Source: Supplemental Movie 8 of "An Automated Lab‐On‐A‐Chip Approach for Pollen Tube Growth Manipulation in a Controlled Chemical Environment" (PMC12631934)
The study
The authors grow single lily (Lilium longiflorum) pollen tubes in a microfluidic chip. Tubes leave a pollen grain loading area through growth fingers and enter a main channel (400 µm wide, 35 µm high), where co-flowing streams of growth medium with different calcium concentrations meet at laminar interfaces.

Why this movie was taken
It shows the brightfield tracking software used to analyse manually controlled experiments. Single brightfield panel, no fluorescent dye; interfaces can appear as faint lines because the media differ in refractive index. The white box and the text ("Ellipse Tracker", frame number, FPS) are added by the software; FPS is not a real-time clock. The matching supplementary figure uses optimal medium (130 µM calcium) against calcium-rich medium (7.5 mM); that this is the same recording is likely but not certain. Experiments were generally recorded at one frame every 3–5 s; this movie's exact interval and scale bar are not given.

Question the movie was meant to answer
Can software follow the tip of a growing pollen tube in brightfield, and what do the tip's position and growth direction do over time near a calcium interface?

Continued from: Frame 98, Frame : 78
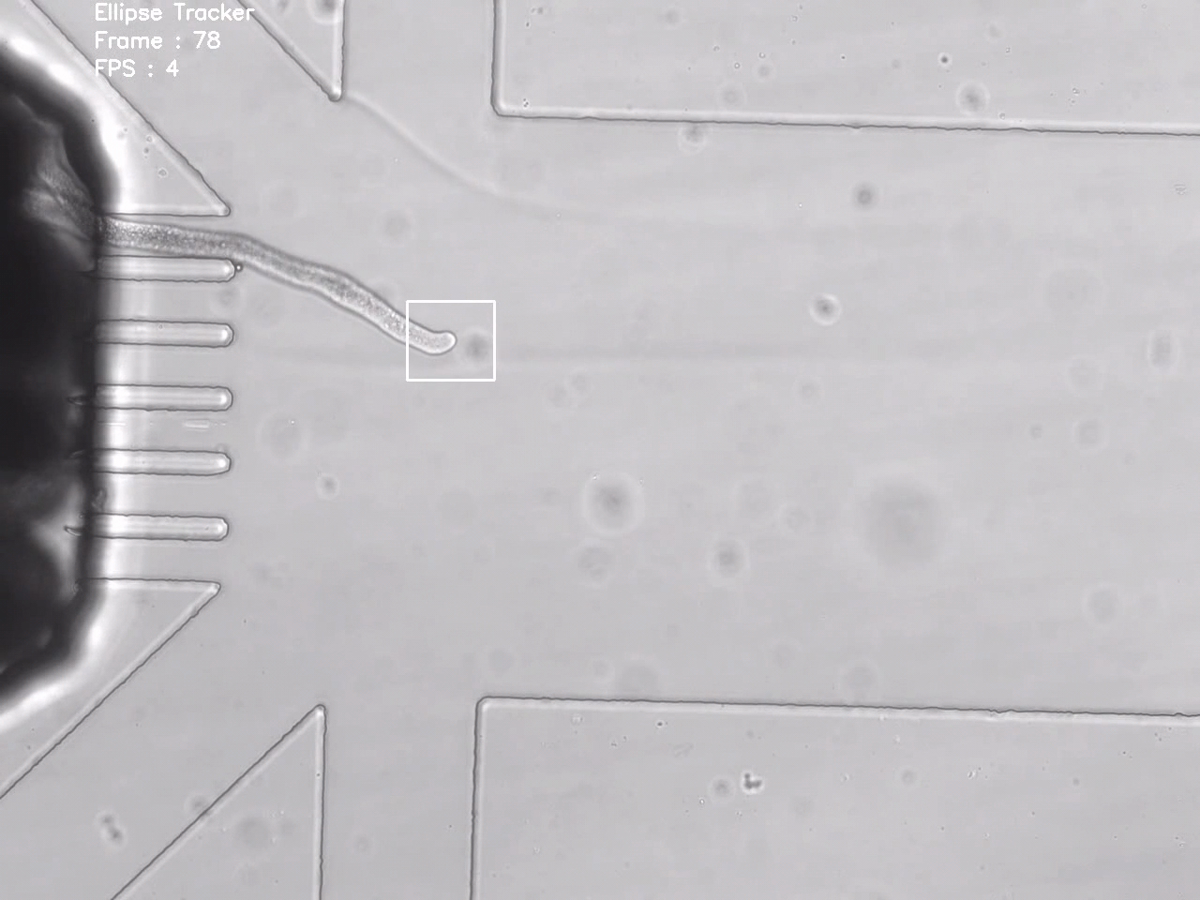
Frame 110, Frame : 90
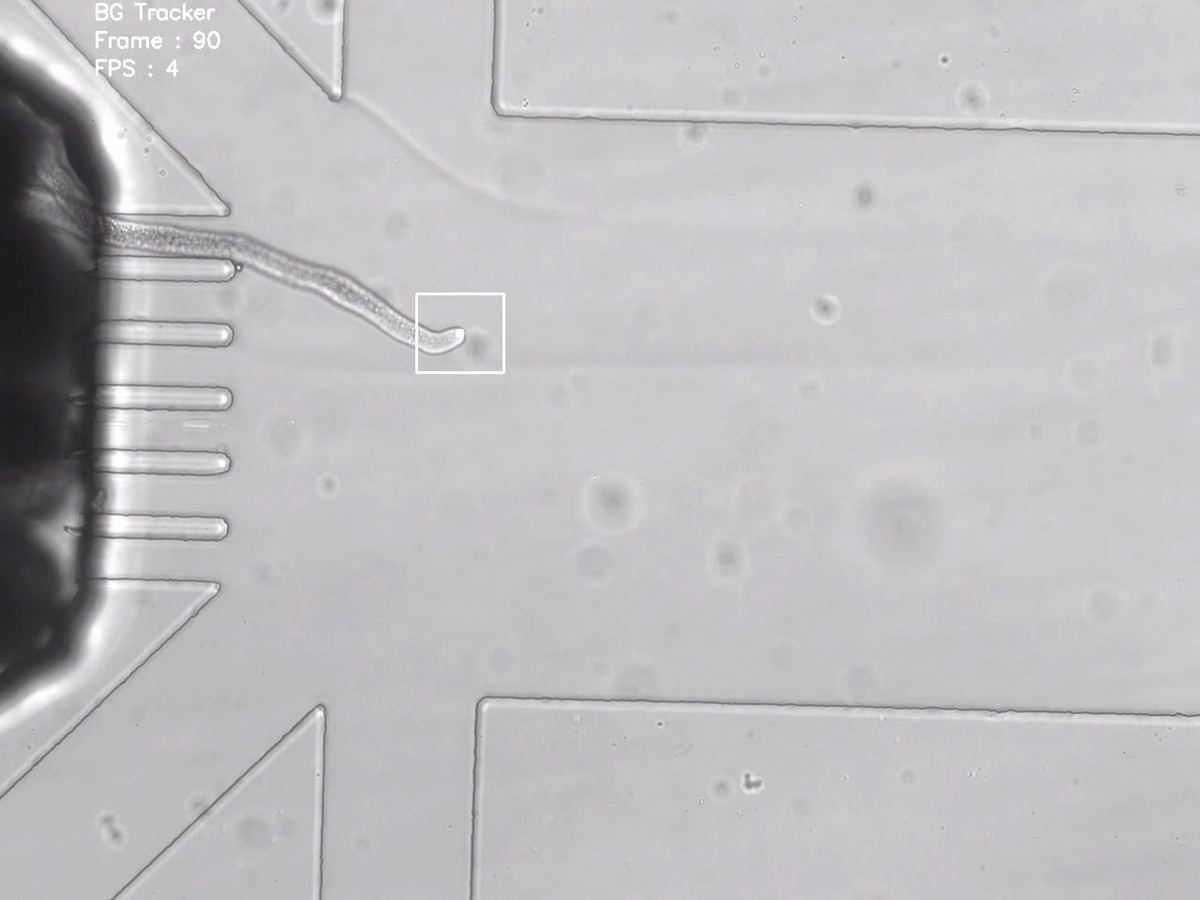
The pollen tube is now growing steadily away from the presumed interface. Its newest segment runs about 23–25° from the channel axis, the same heading as in the last interval, so the hook looks more distinct because the tube beyond it is longer, not because the tip is still curling. The apex gains about 7 µm, close to 0.57 µm per frame, the rate it had before it met the interface. The shank behind the hook stays put, and the new heading cuts across the streaming medium, which further weakens passive pushing by flow.

The interface has drifted a few micrometres farther away and the dome is now about 9 µm clear of it. Secretion and wall yielding have therefore probably re-centred on a pole facing the new direction: a lasting offset would keep bending the tube.

A turn that follows contact and then stops once the dome is clear fits avoidance better than small random wandering, but one tube cannot settle it. The dome is no wider than before, so steering has cost no visible wall stability.

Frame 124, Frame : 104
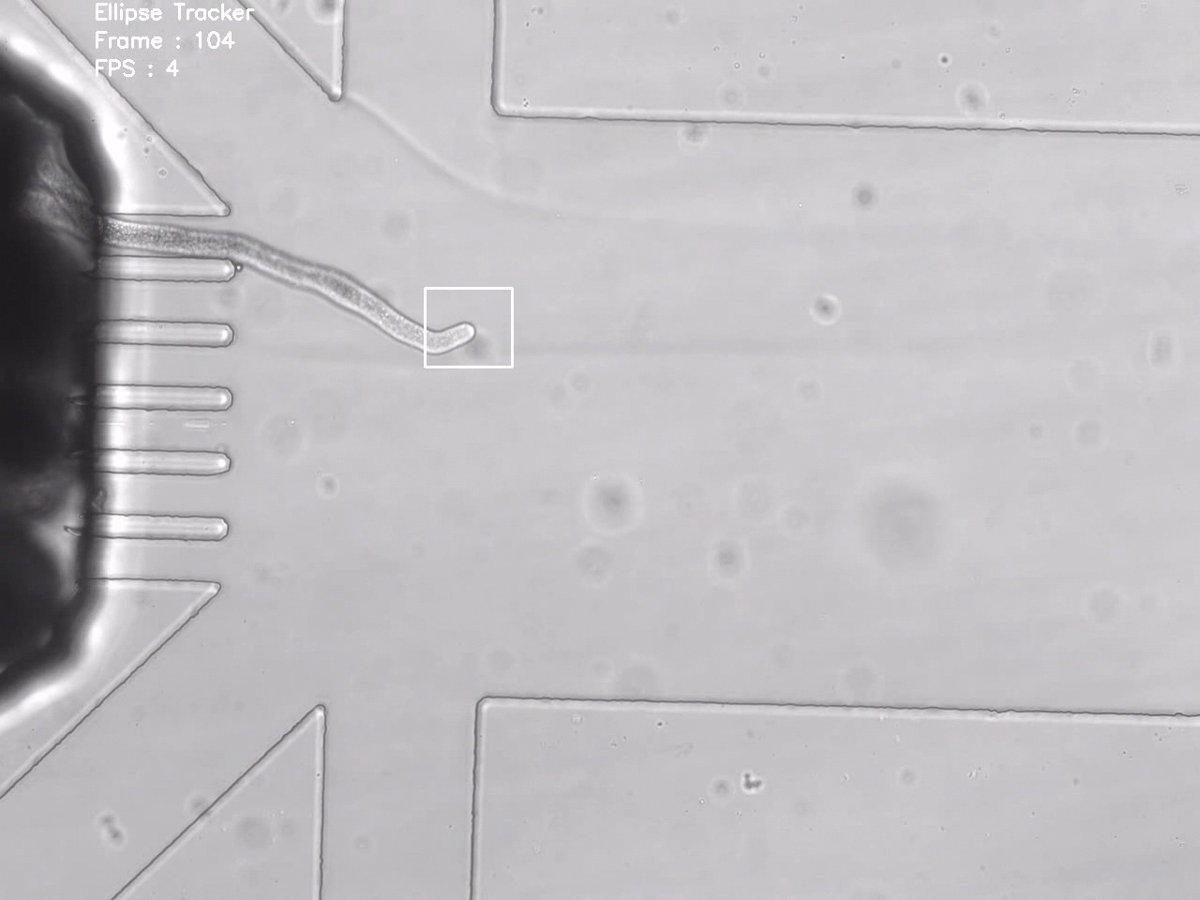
The pollen tube has finished this turn and is extending straight, away from the presumed interface. The apex gains about 7–9 µm, roughly 0.55 µm per frame, and holds a heading about 25° from the channel axis, unchanged from the last interval. The hook stays where it formed while the segment beyond it lengthens, so secretion and wall yielding are probably centred on the new pole. The dome remains rounded and no wider than the new segment, so steering has cost no visible growth or wall stability.

The interface has meanwhile drifted back roughly 4–7 µm and now lies along the outer side of the hook. That flank no longer elongates, so contact there should have little effect on direction. The growing dome is still clear, but only by about 5 µm, less than a third of a tube width, so a further small change in the streams could bring the calcium boundary back to it. So far the behaviour fits avoidance followed by stable polarity.

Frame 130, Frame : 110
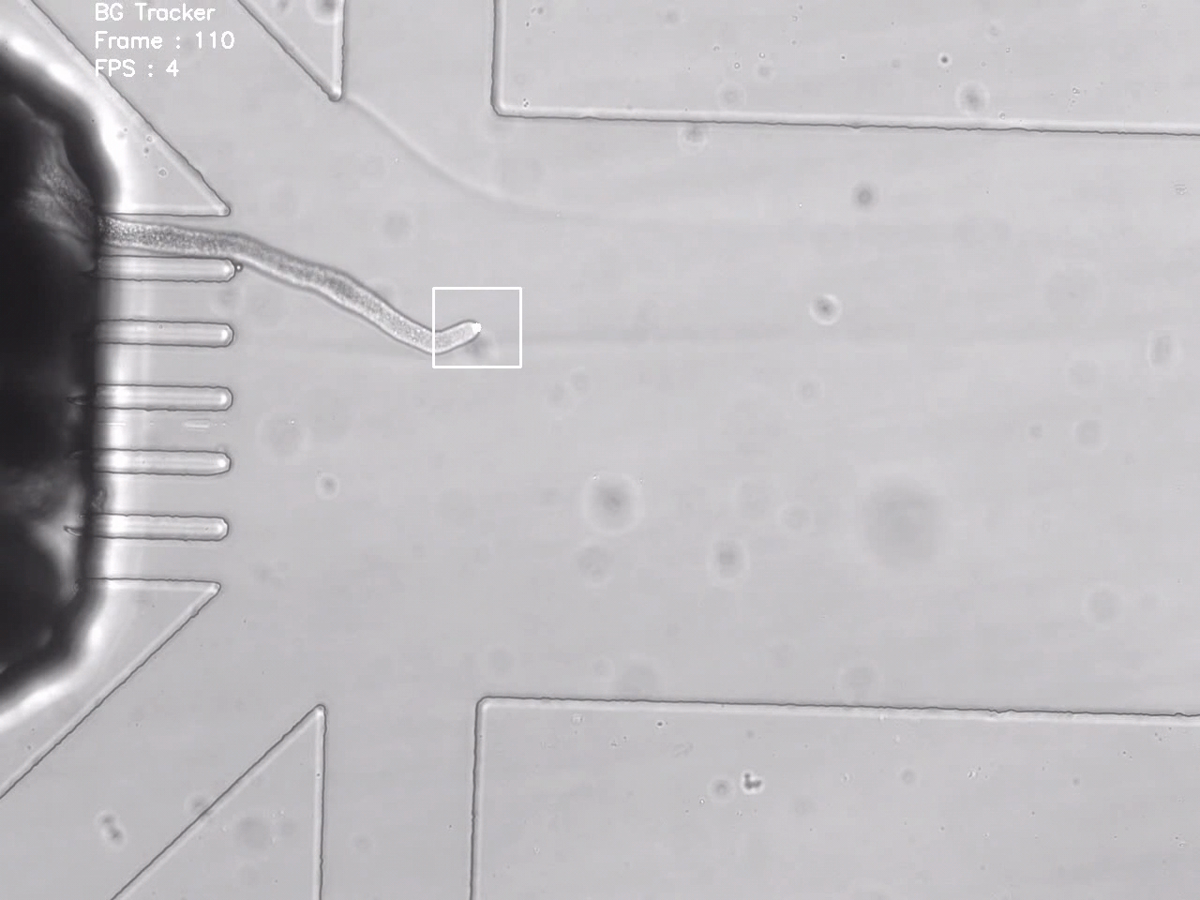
The pollen tube keeps extending along its new heading, away from the presumed interface, without further curling. Its apex gains only about 3–4 µm in six frames, again roughly 0.5–0.6 µm per frame. The hook stays fixed while the segment beyond it lengthens at a similar angle, about 26°, supporting the idea that secretion and wall yielding have re-centred on the new pole. The pointed look of the dome appears only with the software's bright mark, so it is probably not a real change in tip shape.

The interface shifts roughly 8 µm toward the tube, faster than the tip grows away, and from about frame 108 it lies level with the lower edge of the dome. The growing wall has thus met the presumed calcium boundary a second time. This contact is shallower than the first, touching only the edge of the dome, and only about three frames old, so the absence of a new turn does not yet show whether the cell still responds.

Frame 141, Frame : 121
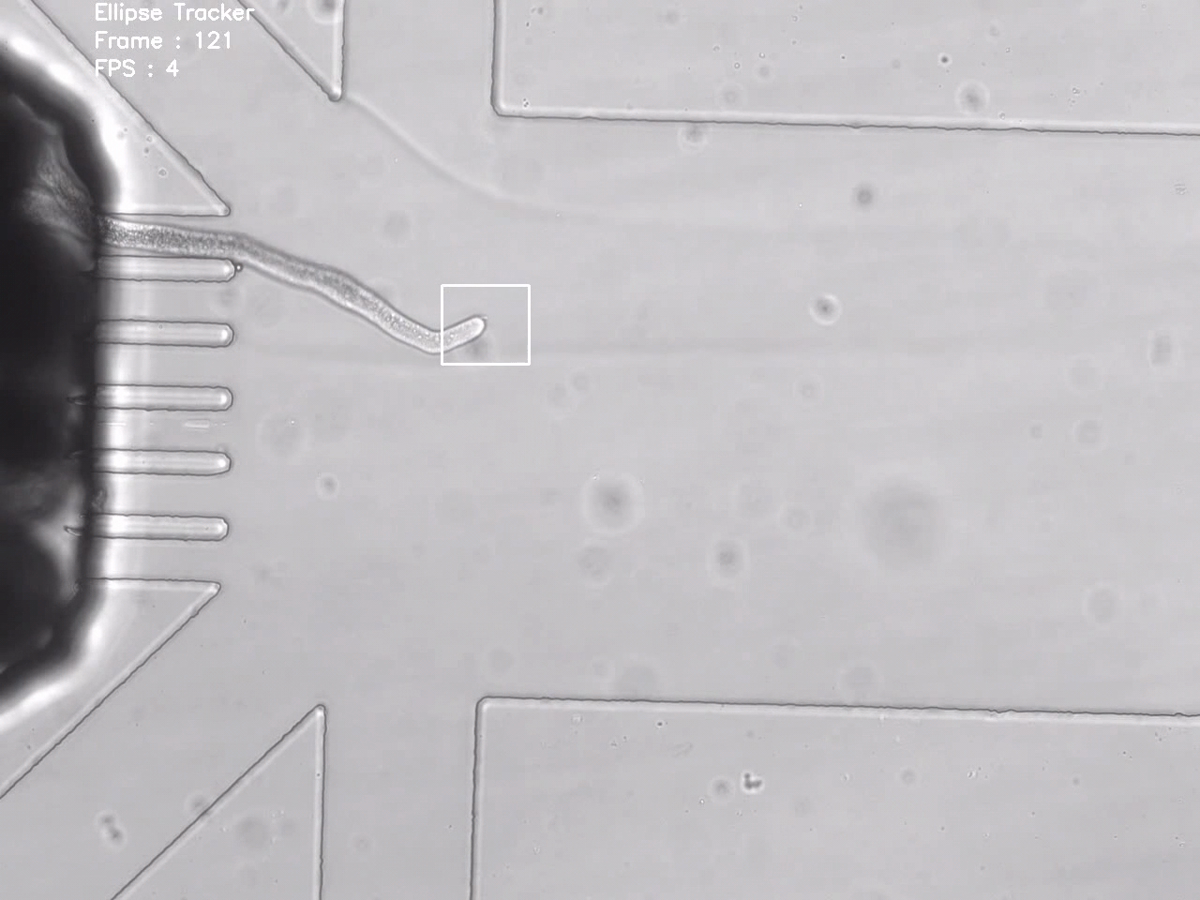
The pollen tube has begun a second, smaller turn away from the presumed interface. Its heading, steady at about 26° through the brief contact, is now about 37–39° from the channel axis, a change of roughly 10° that starts within a few frames of that contact. The hook stays fixed, so the bend again arises at the growing apex, probably through a renewed bias of secretion and wall yielding toward the flank facing away from the interface.

Growth also slows slightly: the apex gains about 5–6 µm in 11 frames, just under 0.5 µm per frame against 0.55 before. Slower growth together with a turn repeats, in weaker form, what followed the first and longer contact.

The interface falls back about 5 µm in a single frame at the start of the interval and then a little farther, toward the outer side of the hook, so this response continues after contact has ended. A small particle has also caught on the dome's far side since about frame 116; it is unlikely to start a turn already under way, but it is a second possible influence. The dome is smooth and rounded without the software mark, confirming that the pointed look was not a change in the wall.

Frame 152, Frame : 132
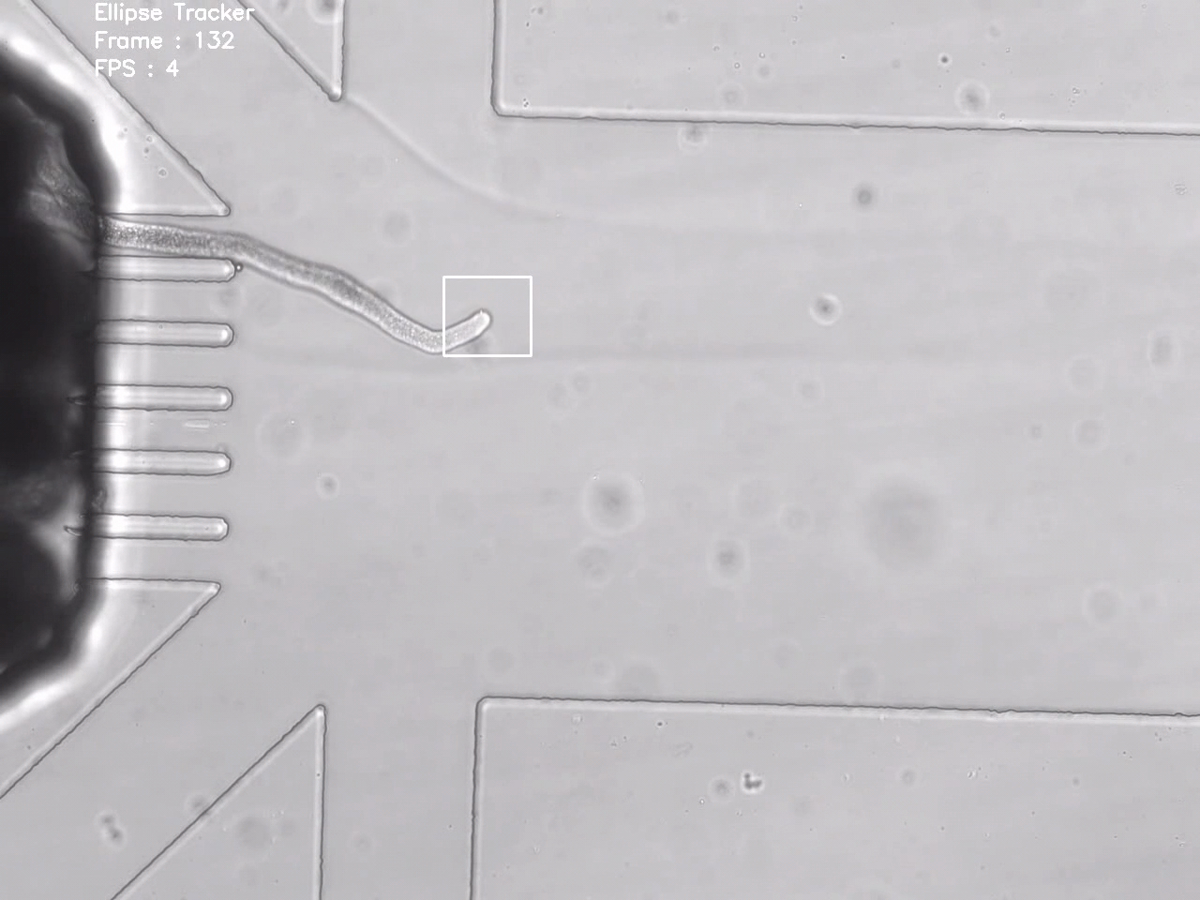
The pollen tube is still elongating and steers a little farther from the presumed interface: its latest advance runs about 45° from the channel axis, against 37–39° in the last interval. Its apex gains about 5–6 µm in 11 frames, roughly 0.5 µm per frame, so the slightly slower growth that followed the second contact persists.

Exocytosis and wall yielding therefore probably still favour the flank facing away from the interface. The interface has receded about another 5 µm and passes just outside the fixed hook, nearly 20 µm from the dome's near flank, so immediate contact is not driving this tilt. A delayed response to the earlier contact is the simplest reading, with ordinary wandering as the alternative.

The particle caught on the wall gives a natural marker of how this cell grows: it stays in place while the dome moves past it, so it now sits on the shoulder of the tip. Wall that leaves the dome has stopped advancing, and all elongation lies ahead of it. The dome remains rounded and narrow, without swelling or rupture.

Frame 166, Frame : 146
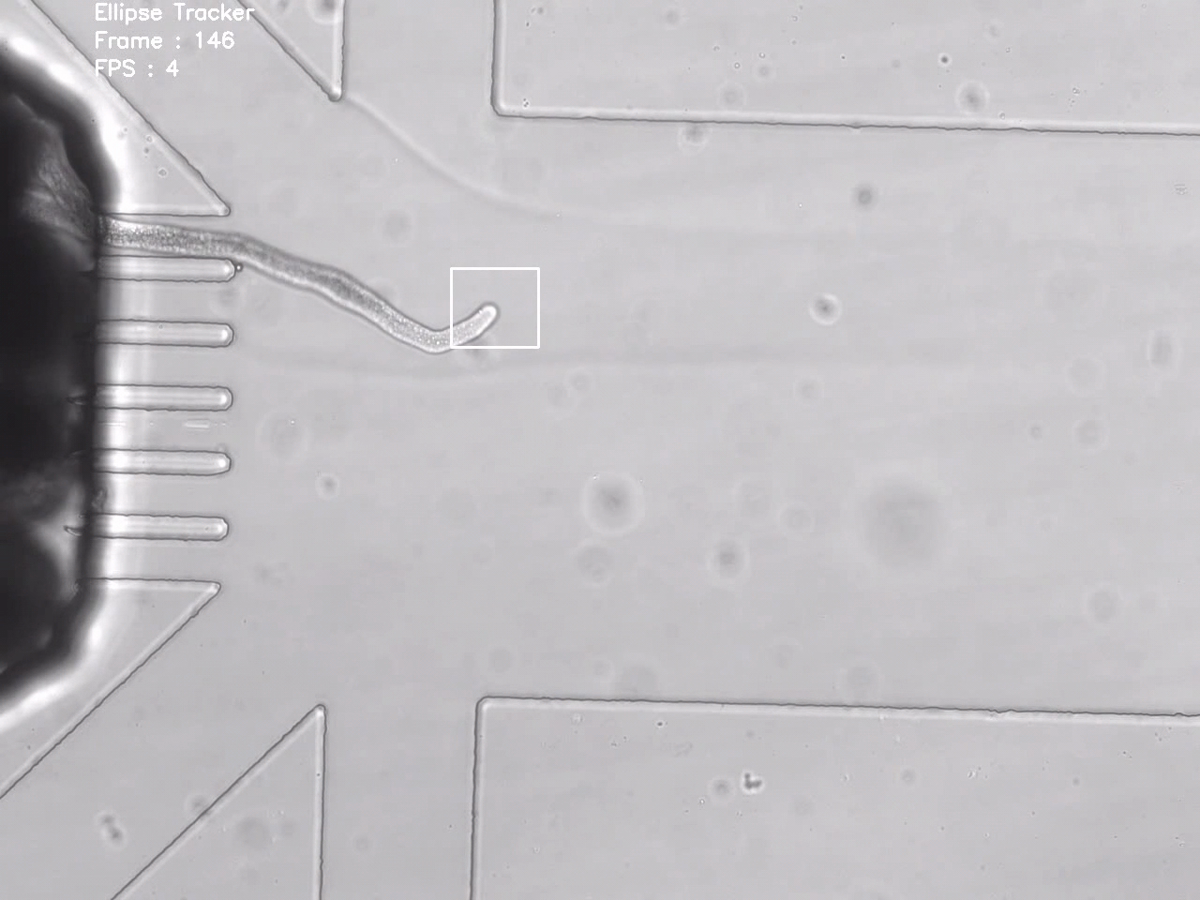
The pollen tube keeps elongating on the steeper heading it reached after the second contact, with no further bend. Its latest advance is about 43–45° to the channel axis, as in the last interval, against about 25° for the straight part just beyond the fixed hook. The second turn is therefore complete, and secretion and wall yielding have probably re-centred on the pole once more.

The apex gains about 6–8 µm in 14 frames, close to 0.49 µm per frame, still some 10% slower than before the second contact. The tip's outline is softening, so the cell may be tilting out of focus, which would shorten its apparent advance; a true slowing through wall stiffening or reduced secretion is the alternative.

The interface recedes a few more micrometres as the tip grows away and is now roughly 25 µm from the dome's near flank, so direct contact is not guiding the tip. The particle on the wall has stayed where it was and lies on the flank, behind the advancing dome, showing again that only the apex extends. The dome stays rounded and narrow, so turgor and wall delivery still appear balanced.

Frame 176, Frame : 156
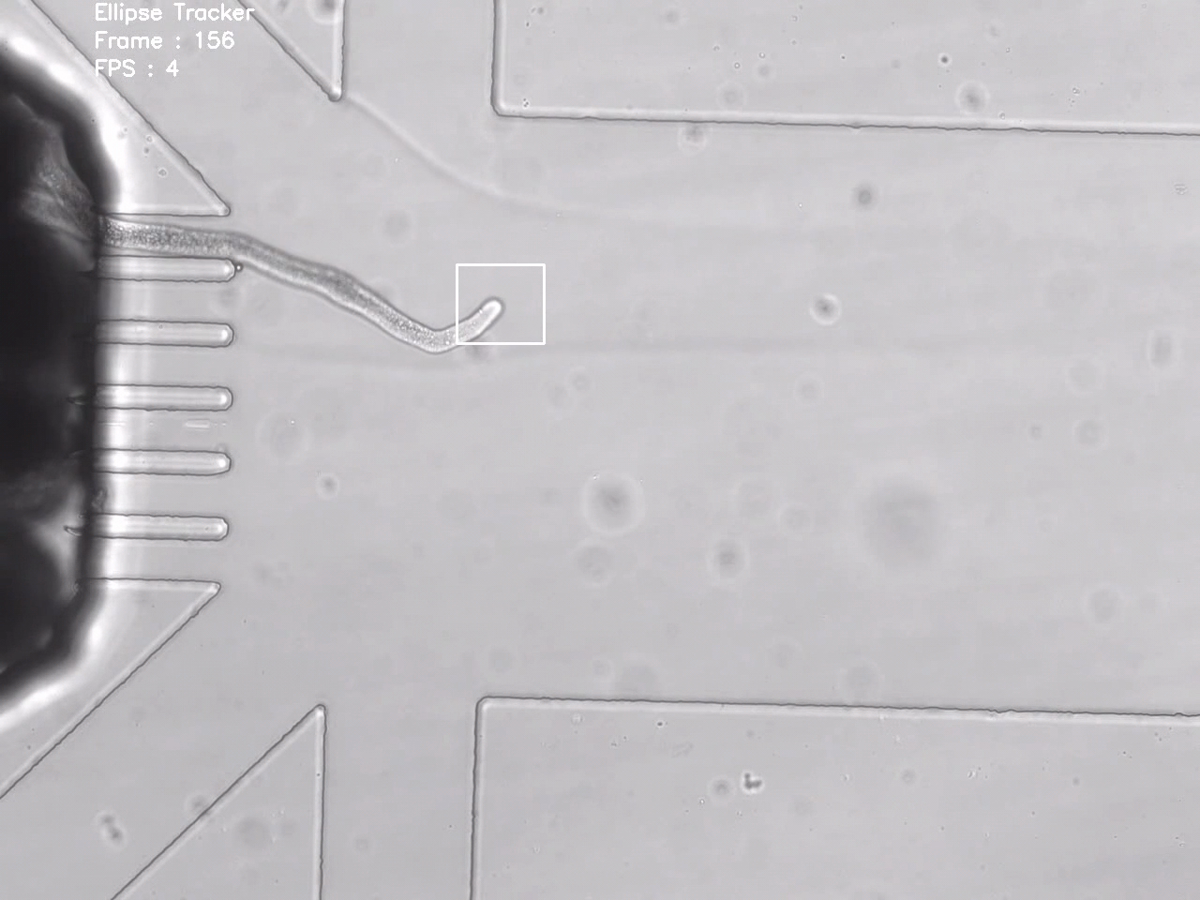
The pollen tube keeps elongating on its steeper heading, away from the presumed interface, with no clear further turn. Its apex gains about 4–5 µm in 10 frames, roughly 0.45 µm per frame, so the modestly slower growth that followed the second contact continues, unless a tilt out of focus is shortening the apparent advance. The latest advance lies within error of the previous roughly 45° heading. Secretion and wall yielding are therefore probably near the centre of the newly oriented pole.

The interface drifts back roughly 5 µm, mostly in the later part of the interval, and lies outside the fixed hook, where the wall no longer elongates. The growing dome's near flank remains more than 20 µm away, over a tube width, so unlike the earlier approach this one does not reach the wall that can still be reshaped. The unchanged direction therefore says little about calcium sensitivity. The dome stays rounded and narrow.

